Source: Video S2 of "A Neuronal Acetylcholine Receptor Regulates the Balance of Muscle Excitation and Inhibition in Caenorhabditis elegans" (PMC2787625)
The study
The authors study acr-2(n2420), a mutation isolated in a screen for worms that shrink when touched gently. It changes one amino acid in the pore-forming segment of ACR-2, an acetylcholine receptor subunit. They use genetics, drugs and recordings to ask what the receptor does in movement.

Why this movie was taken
It belongs to the drug tests on acr-2(n2420) worms. Mecamylamine is a noncompetitive open-channel blocker of acetylcholine receptors. In the counted assay, 1-day-old adult hermaphrodites on seeded agar plates were filmed before the drug, hourly for 3 h on 100 µM mecamylamine, and 30 min after return to drug-free plates. A "convulsion" was scored when the nose moved backwards without the tail moving. Plain grey video, no fluorescent marker. The first and last frames differ in appearance, so there may be more than one clip; which frames are with or without drug, the exact dose and age here, frame interval and scale are not stated.

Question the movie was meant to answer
Does mecamylamine affect how these mutant worms move, including how often they convulse?

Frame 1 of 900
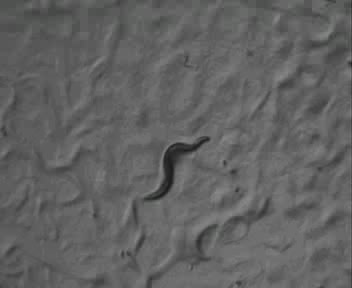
A *C. elegans* crawls by bending: cholinergic motor neurons in the ventral nerve cord excite body-wall muscle on one side while also driving GABA motor neurons that relax the opposite side. Passing this alternation along the body produces a travelling wave that pushes against the agar. ACR-2 is known to act in the cholinergic motor neurons themselves, so it can tune how strongly they fire. The n2420 change lies in the segment lining the channel pore and is known to be a gain of function: recordings show more cholinergic excitation and less GABA inhibition, with spontaneous contractions of body muscle (PMC3642046). When muscles on both sides contract together, the body should shorten and the nose jerk back while the tail stays put, the scored convulsion. Mecamylamine enters open acetylcholine receptor channels and blocks them, so it tests whether excess channel activity sustains the defect, although it can also block other acetylcholine receptors.

At this moment the worm holds a smooth S, its opposing bends showing that muscle on the two sides is contracting in different places rather than all at once. The blunter, paler end is probably the head, where the pharynx lacks the dark gut granules. Grooves in the lawn record earlier crawling, not necessarily by this animal. One posture cannot reveal convulsion rate or drug state.

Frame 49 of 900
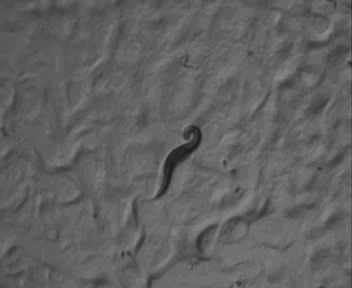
The worm is driving one deep bend at its front end while the rest of the body barely advances. That end curls from a shallow hook into a nearly closed loop, so muscle along the inner side is shortening while the outer side lengthens. The curl builds steadily. The posterior stays nearly still until late, when its bend straightens and it slides forward into the old mid-body curve. This direction of travel strengthens the view that the curled end is the head.

The nose ends up nearer the body, but by curling: the worm keeps roughly the same length along its midline, so I would not call this a convulsion from muscle contracting on both sides. A bend that keeps deepening instead of reversing suggests that the switch between sides is delayed at the head, possibly because excitation there outweighs GABA inhibition. Normal worms also make deep head bends when turning, so this one bend does not reveal a mutant or drug effect.

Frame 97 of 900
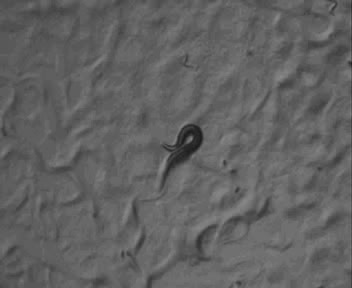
The worm is carrying its deep bend through into a turn, so the bending wave is travelling along the body rather than stalling at the head. The head slides along the worm's own flank, emerges on the other side of the loop, and by the end curves back away from the body. The next stretch of body follows it around the bend, which stays almost fixed on the agar. The tail draws forward, leaving a longer groove behind it. A standing loop with the body flowing through it means that each muscle segment contracts, then relaxes, as the wave passes backward.

The head's opposite bend shows that it has now switched sides, which weakens my earlier idea of a delayed switch caused by excess excitation. The manoeuvre resembles the omega turn wild-type worms use to reorient. The head and tail advance along the path together, so there is no convulsion here, but this cannot reveal the drug state.

A much smaller worm, probably a larva, also crawls in at the edge of the lawn, so other animals share the plate. In this mutant convulsions are known to begin only in mid-larval life (PMC3642046), so its movement says little about the drug.

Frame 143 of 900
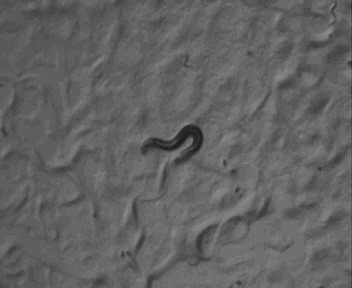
The worm is leaving the turn by crawling forward, and its head has already begun the next bend. The nose first points away from the trailing body, then straightens and hooks back toward the old track. Head muscle on one side must therefore relax as the other side shortens, so excitation and inhibition are still alternating between the two sides here, which further weakens the delayed-switch idea. The bend behind the head remains at nearly the same spot on the agar as body passes through it, giving the purchase for forward thrust.

The visible posterior withdraws from its groove early, while most of the nose's advance comes later. The worm may briefly shorten as its rear catches up, which would fit some contraction on both sides, but a pale, tapered tail is easily lost in the groove, so I would not rely on it. The nose never jerks back, so this is not a scored convulsion.

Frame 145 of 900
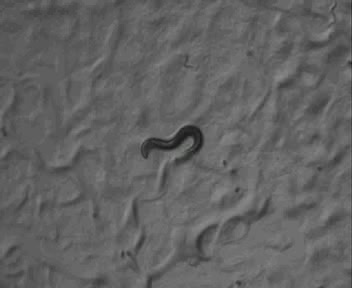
The head muscle keeps shortening on the inner side of the new bend, so the nose hooks a little further round toward the old track while the body behind it holds almost the same curves. The picture renews itself only every sixth frame, so this is a single step that may span up to six frames of movement. The nose moves by about 6% of visible body length, mostly sideways along its hook. The large bend stays put on the agar, and the rear end barely shifts.

The nose moves onward along its curve rather than back toward the tail, and the body does not visibly shorten or thicken, so there is no sign of muscle contracting on both sides at once. The circuit is therefore probably still in ordinary alternation, with the head starting a bend that has yet to pass backward. So short a step cannot show how often this animal convulses, or whether mecamylamine is present.

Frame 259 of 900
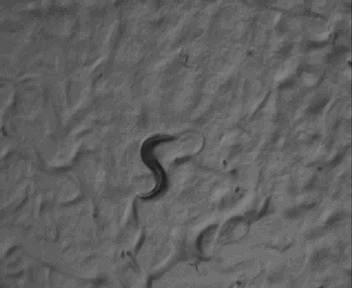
The motor circuit is now passing alternating bends from head to tail, so the worm crawls steadily forward, covering about a tenth of its visible length every 24 frames. The bend the head had just begun at the last note stays at nearly one place on the agar while the body slides through it, and it now lies in the posterior half. The front has meanwhile bent the opposite way, so muscle on the two sides is switching in turn, as expected if GABA neurons relax one side while cholinergic neurons excite the other.

The head re-enters the older groove and follows it back, as it would after a completed omega-like turn. The groove probably guides the body mechanically, so its shape may partly set these bends. The tail leaves an empty loop behind it.

Body length shows no clear, sustained loss and the nose never slides back along the body's line, so there is no sign of a convulsion on the way. Orderly crawling could reflect blocked channels or simply a quiet spell in an untreated mutant.

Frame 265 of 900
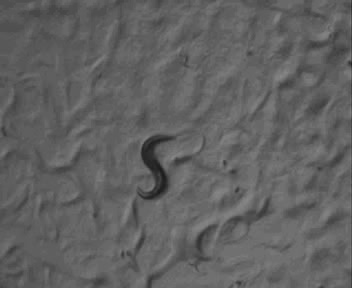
The head muscle now contracts on the inner side of the front bend, tightening it while the worm keeps moving. The nose first lies beside the start of the next stretch of groove, then swings inward into a small hook. It appears within one renewal of the picture, which happens only every sixth frame, so its real speed is unknown. The body meanwhile slides forward by about 3% of its visible length, its usual pace for so short a time, so the small shift of the mid-body bends and tail is not a pause.

In *C. elegans*, the head is bent mainly by nerve-ring motor neurons such as SMD and RMD, so it can be steered while the ventral-cord circuit, where ACR-2 acts, carries the travelling wave. The hook is probably exploratory or the start of a deeper turn. Because it leads off the groove, the groove is guiding the head less than I suggested.

The nose comes nearer the body by curling, with no clear shortening or thickening, so I would not score a convulsion, and the drug state remains open.

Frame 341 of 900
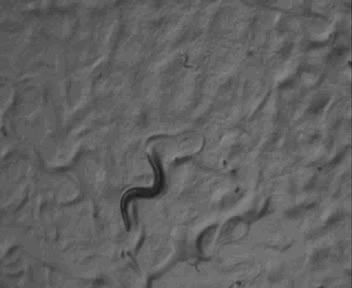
The motor circuit keeps the worm crawling forward as the head releases its hook and bends the opposite way. The nose first swings outward, then turns onto a new heading as the bend behind it forms. This favours a brief exploratory movement over the deeper turn I had left open. The muscle that made the hook must have relaxed while its opponent shortened, so the two sides are still switching in turn.

The older bend stays at nearly the same place on the agar while the body flows through it, so relative to the animal it moves from the front toward the rear. The head now runs beside the old groove rather than in it, further suggesting that neural steering, not the track alone, sets the path.

The tail draws forward along with the nose, and progress is slower by the end. Length and thickness look preserved and I see no backward nose jerk, so no convulsion is evident. Long, orderly propagation like this would fit effective channel block, but an untreated mutant between convulsions could look the same.

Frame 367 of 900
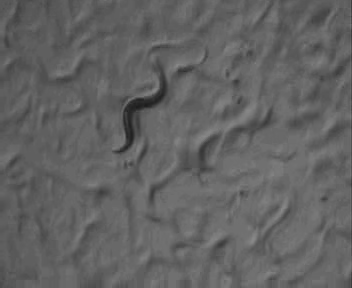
The worm crawls on while the plate is repositioned, and its head muscle begins the next bend on the side opposite the last. Judged against the grooves, the body slides forward by about a tenth of its visible length between frames 337 and 361, its usual pace. During the shift the picture mostly carries the old posture along, so the nose seems to stand still and then jump ahead into a hook; I would not read that as a pause followed by a sudden bend. Behind the head, the two older bends stay nearly fixed on the agar while the dark gut region moves forward through them, so the travelling wave continues.

If the worm felt the plate move, it neither backed up, as worms on a tapped plate do (PMC3750945), nor visibly shrank, although n2420 was isolated for shrinking when touched. The strength of the stimulus is unknown, so this is weak evidence.

The body looks somewhat longer now, probably because the pale tail was hidden in its groove before, so I would not read this as recovery from contraction. The nose never jerks back, so there is no visible convulsion, and the drug state stays open.

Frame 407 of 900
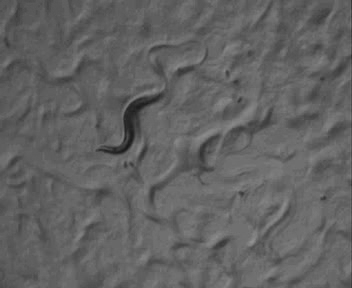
The motor circuit is now driving continuous forward crawling, and the head bend that was just forming has grown into a full bend that the front of the body follows. The nose moves ahead in small, regular steps, with no pause or reversal. Both older bends stay nearly fixed on the agar as the body slides through them, and the rearmost curve straightens as the tail leaves it, so the wave is being completed at the tail while a new bend forms in front. Near the end, the nose tip may curve slightly the other way, which would mean head muscle is beginning its next switch.

The dark rear withdraws farther than the nose advances, mostly in the first half, so the visible body looks shorter. Some contraction on both sides could do that, but I see no clear thickening, and the pale tail is probably partly hidden in its groove. With the nose moving only forward, this is not a scored convulsion, and drug state remains unknown.

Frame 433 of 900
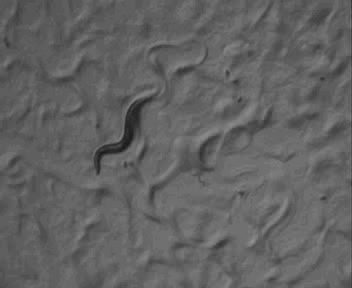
The head muscle has now switched sides, confirming the reversal I suspected at the nose tip: the nose turns away from the previous bend, makes a short, tight hook, and extends on the new heading. The older bends stay nearly fixed on the agar, so alternating excitation and relaxation still produce a normal-looking wave. Progress is uneven, with the nose almost stalling midway before its late turn and extension.

The nose gains more distance along its path than the dark rear does, so the visible body looks longer again. This reverses the shortening in my last note and makes a mild contraction on both sides, followed by relaxation, worth keeping open. The rear sits in a groove, though, and a pale tail going in and out of view could give the same result. Without clear thickening, I cannot separate the two.

The nose comes inward only by hooking, never jerking straight back, so this is not a scored convulsion. The drug state remains unknown.

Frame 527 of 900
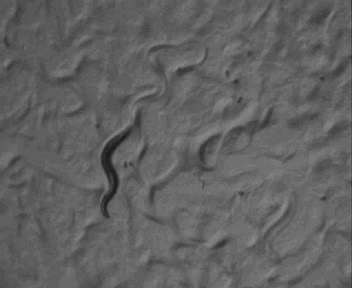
The worm's motor circuit completes a full side-to-side cycle at the head and then passes these bends backward as forward crawling. The head first keeps turning the way it was already bending, into a tight hook, then turns the other way and pushes out on a new heading. By the end the nose tip curves slightly back again, so another switch is probably starting. The deep hook was therefore a large head swing, not a second omega-like turn.

The gut-filled body slides forward through both new bends. The first opens as it moves rearward and drifts slightly inward, suggesting that bending there relaxes or the body slips a little; the second holds its place better.

The dark tapered strip behind the body may be partly groove shadow, so I would not count the longer outline as stretching. I see no clear thickening or nose jerk toward a still tail, hence no visible convulsion. Sustained alternation fits effective channel block but also an untreated mutant between convulsions.

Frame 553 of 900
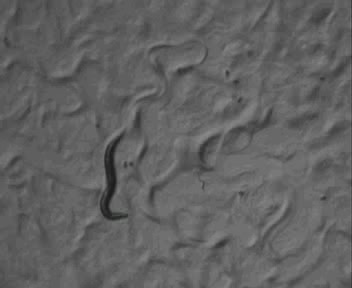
The motor circuit completes the head switch I suspected, and the new bend grows as the worm crawls on. The nose first pushes ahead, swings sharply sideways about midway, then lengthens along that heading as the body follows into the curve. Head muscle on the inner side must be shortening while the opposite side relaxes. This newest bend holds its place on the agar and probably gives purchase for the advance.

Farther back, the two older bends flatten, leaving the rear half almost straight. Muscle there is probably relaxing unevenly or driving the wave weakly, or the body is slipping sideways. Weakened excitation from channel block could contribute, but so could the mutation or ordinary variation.

The dark strip behind the worm stays put as the rear pulls away from it, so it was groove shadow rather than tail. The nose advances more than the rear, but the flattening bends account for much of that, and midline length looks about unchanged. There is no visible convulsion.

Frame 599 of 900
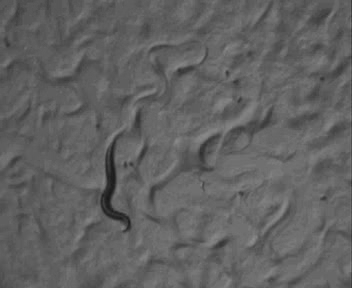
The head muscle switches sides again, beginning the next bend while the body behind it nearly stops. For most of this stretch the dark rear hardly moves on the agar, and it draws forward clearly only near the end. The nose first inches ahead along its heading, then turns away from the previous bend about midway and curls steadily into a small hook. Muscle on the new inner side must be shortening as its opponent relaxes, and it does so before propulsion picks up again.

The bend behind the head opens somewhat but stays near the same place on the agar. The rear half keeps its shallow curve, so its flattening has not clearly worsened, but strong bending is still confined to the front, perhaps because nerve-ring neurons can bend the head while ventral-cord drive is low. Channel block could weaken that drive, as could an ordinary slow spell.

The nose turns inward by curling, without obvious body thickening or a backward jerk, so no convulsion is visible.

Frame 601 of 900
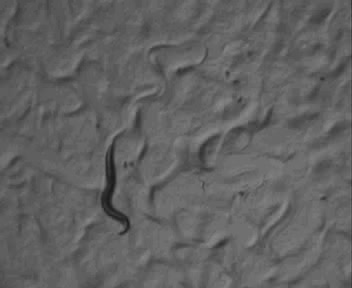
The head muscle keeps shortening on the inner side of the new bend, so the nose pushes a little farther round its hook as the worm moves forward. The picture renews only every sixth frame, so this is one step that may span up to six frames. In it the nose gains ground along its curve and the hook widens rather than just tightening, as it should if body is feeding into the bend while the head steers. This supports reading it as the start of another crawling bend. The bend behind it stays at nearly the same place on the agar, and the dark rear draws forward slightly, so the front and rear are moving in the same direction.

A scored convulsion would need the nose to retreat while the tail stayed still, and neither happens here; the body does not clearly shorten or thicken. The rear half keeps its shallow curve, so I cannot yet say whether the new bend will pass backward strongly. So short a step says nothing about drug state.

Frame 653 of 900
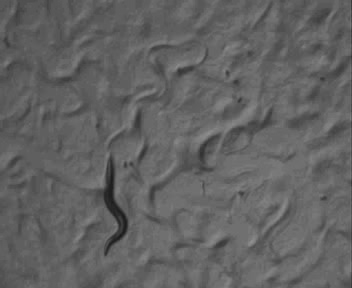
The worm turns the new head bend into a full crawling bend, but its head adds a foraging-like swing on the way. The hook first opens as the nose swings outward, then head muscle on the inner side shortens again and the nose swings sharply back. It then advances steadily, curving slightly the other way by the end, so another switch is beginning. That quick opening and re-bending probably reflects nerve-ring control laid over the slower crawling rhythm, so the build-up was less steady than I suggested.

Behind the head, the bend stays nearly fixed on the agar and keeps its depth while more of the body enters it. The ventral-cord circuit can therefore sustain a strong bend at least into the front third. The older bend opens and the tail stays almost straight, so weaker posterior bending persists.

The tail moves forward with the nose and midline length looks unchanged, so I see no convulsion. This still fits either partial channel block or an untreated quiet spell.

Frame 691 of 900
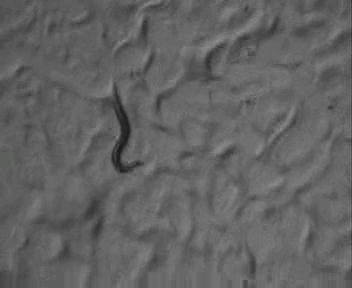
The head muscle completes the switch I saw starting, and the worm builds that slight counter-curve into its deepest bend since the large head swing while crawling on. The plate is being moved again, but measured against the grooves the body slides forward at least as fast as usual, so the worm neither halts nor backs up. The nose first points onward, then curls progressively and finally extends on a heading roughly across the old one. The hook deepens without reopening, so this looks like a single sustained head contraction in the crawling rhythm, possibly also steering, rather than a foraging swing.

The previous bend stays near its place on the agar as body slides through it and now lies around mid-body, so the wave is still passing backward. It becomes shallower and drifts slightly inward, again suggesting that bends weaken or slip behind the front third. The tail is leaving the oldest bend.

The rear draws forward by about as much as the body slides through the front bends. With no backward nose jerk or thickening, no convulsion is visible, and the plate movement provoked no shrinking. Weaker posterior bending could reflect partial channel block, the mutation itself or slow crawling.

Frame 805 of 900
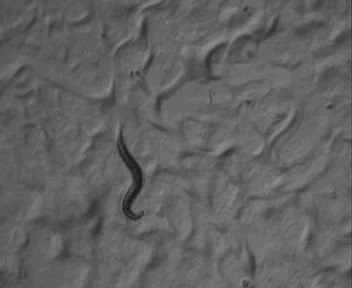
The motor circuit completes one full crawling cycle, bringing the worm back to nearly the same posture about half a body length ahead. The head turns sharply away from its old hook, deepens that bend by midway, then straightens and hooks back to the original side. Head muscle on each side has therefore contracted and relaxed in turn.

Both front bends pass backward relative to the body while staying close to their places on the agar. The first reaches the rear and becomes shallow; the second now lies near mid-body and has drifted only slightly inward. Strong bending thus extends farther back than earlier, although waves still fade toward the tail, so ventral-cord drive may weaken there or the body may slip.

The visible body looks slightly shorter midway, then longer again, but the pale tail may simply be hard to see. The nose keeps following its curve without jerking back, so no convulsion is visible. Such regular alternation fits effective channel block, but also a quiet spell without drug.

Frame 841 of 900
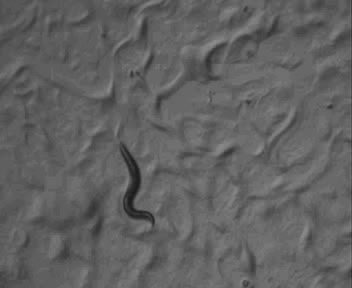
The head motor circuit finishes one bend and starts its opposite, while the body continues feeding forward into the older bends. The nose first curls farther back toward the worm's flank, then swings outward and finally hooks the other way. Muscle on the inner side of the first hook must have shortened and then relaxed as its opponent took over. That hook becomes a full bend behind the head, keeping nearly the same place on the agar; the mid-body bend also holds well. This fits a crawling wave more than a passing head swing.

Most of the rear's advance comes early, before the outward swing; the rear then nearly stops while the head keeps bending, so head steering can continue when propulsion slows. The nose's early return is not a convulsion, because it curls while the rear advances, without clear body thickening.

The pale streak stays behind as the dark rear moves away, so at least part is groove rather than tail. Continued alternation does not reveal whether mecamylamine is present.

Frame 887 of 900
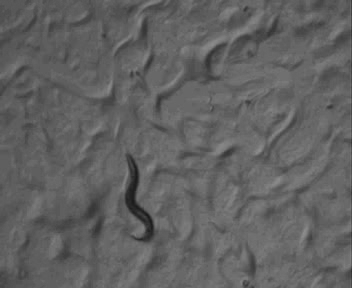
The motor circuit develops the newest head hook into a full crawling bend, and propulsion resumes after the near-stop of the rear. Head muscle on the inner side keeps shortening: the nose moves onward and round, advancing mostly in the first half, then curls slowly back across the worm's path. It does not reopen, which supports a crawling bend rather than a passing head swing. The front of the gut-filled body feeds into the curve while the dark rear draws forward in small steps.

The mid-body bend, which I said was holding well, now opens clearly, and its apex slips slightly toward the tail on the agar. Contraction there is probably relaxing as the body loses some grip, so strong bending is again concentrated in front. Modest posterior bending could reflect mecamylamine, the mutation or slow crawling.

Midline length is preserved and the nose turns back only by curling as the rear advances, so no convulsion is visible.

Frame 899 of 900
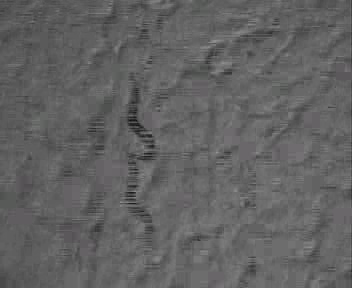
The worm holds its crawling posture almost unchanged, so the motor circuit shows no new bend or wave step in this brief final stretch. The plate is shifted again, but grooves and worm move together. The head bend stays deep and its tip opens only slightly, while mid-body and tail keep their curves. If the shift was a mild mechanical stimulus, it provoked no visible shrinking.

The striped double outline at the end is one worm at two plate positions, with video fields mixed, so it shows neither a second animal nor a stretched or convulsing body. Posture can no longer be measured reliably. This also explains why the last frame looks so different, without needing a second clip.

Across the views sampled, I saw largely forward crawling with alternating bends and no clear convulsion. That fits mecamylamine blocking overactive channels, but without a marked untreated comparison it cannot show that the drug caused it.

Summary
Crawling in *C. elegans* depends on cholinergic motor neurons exciting muscle on one side while GABA neurons relax the other. ACR-2 acts in the cholinergic neurons; the n2420 pore change is a gain of function that raises excitation and lowers GABA inhibition (PMC3642046), so both sides can contract together. Mecamylamine should block the open channels.

The worm starts in a smooth S (frame 1), then makes a deep head bend and omega-like turn (49–143), its body flowing through a nearly fixed loop. It then crawls forward almost throughout, bends passing from head to tail, at about 0.45 visible body lengths per 100 frames. It hooks its head briefly (265), crawls on while the plate is moved (343–367), and switches its head from side to side repeatedly (407–527). The rear half flattens by 553, and the body nearly stops while the head turns (553–589). Crawling continues through a second plate shift (655–691) and a full bending cycle (691–805); the rear stalls again while the head swings (817–835). Plate movement ends the movie (889–899). I saw no convulsion. At least one much smaller worm, probably a larva, crosses the lawn's edge (73–217).

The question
This movie answers the question only partly, but more clearly beside its companion, Video S1, which shows the same mutant convulsing with no drug named. There the nose repeatedly slides back while the body shortens and thickens (S1 frames 351–386 and 606–616). The same tracking finds about 10 such nose slide-backs in roughly 2,400 frames of S1, but none in the 590 frames here that it could follow cleanly; by eye I saw none in the rest. At the S1 rate, two or three would be expected in 590 frames, so their absence is suggestive, not proof. The worm here also covers about twice as many body lengths per frame (0.45 against 0.23 per 100 frames), if both movies have the same frame interval. That is what blocking overactive ACR-2 channels should do, and mecamylamine is reported to suppress these convulsions (PMC3642046). If this worm is on the drug, its crawling is clearly not abolished. Drug state is unmarked, each movie shows one animal on a different lawn, and the picture renews only every sixth frame, so very brief jerks could be missed. Apparent length changes at 407 and 433 may come from a pale tail in its groove.

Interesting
1. Bends fade toward the tail, but this is not special to this animal. Its front bends are nearly twice as deep as in S1 (typical 67 against 37 degrees over a fifth of the body), while rear bends are about equal (21 against 20). The difference therefore lies in the front, and weak posterior drive from partial drug block is not needed to explain it. Measurement: fairly sure; cause: unsure, since lawn and animal differ. Test: measure curvature along the body in wild type and mutant, with and without drug, on matched lawns.

2. The head turns and swings while the body nearly stops (553–589, 817–835). Nerve-ring control of the head may continue when ventral-cord propulsion falls. Movement: confident; interpretation: a guess. Test: image calcium in SMD, RMD and ventral-cord neurons across doses.

3. The worm completes a deep turn (49–143) without visible shrinking, and neither backs up nor shrinks when the plate moves (343–367, 655–691). One-sided contraction with opposite relaxation still works, and the touch response may be reduced, though the stimulus was uncontrolled. Turn: confident; touch response: weak evidence. Test: score turns and calibrated gentle touch before, during and after drug.

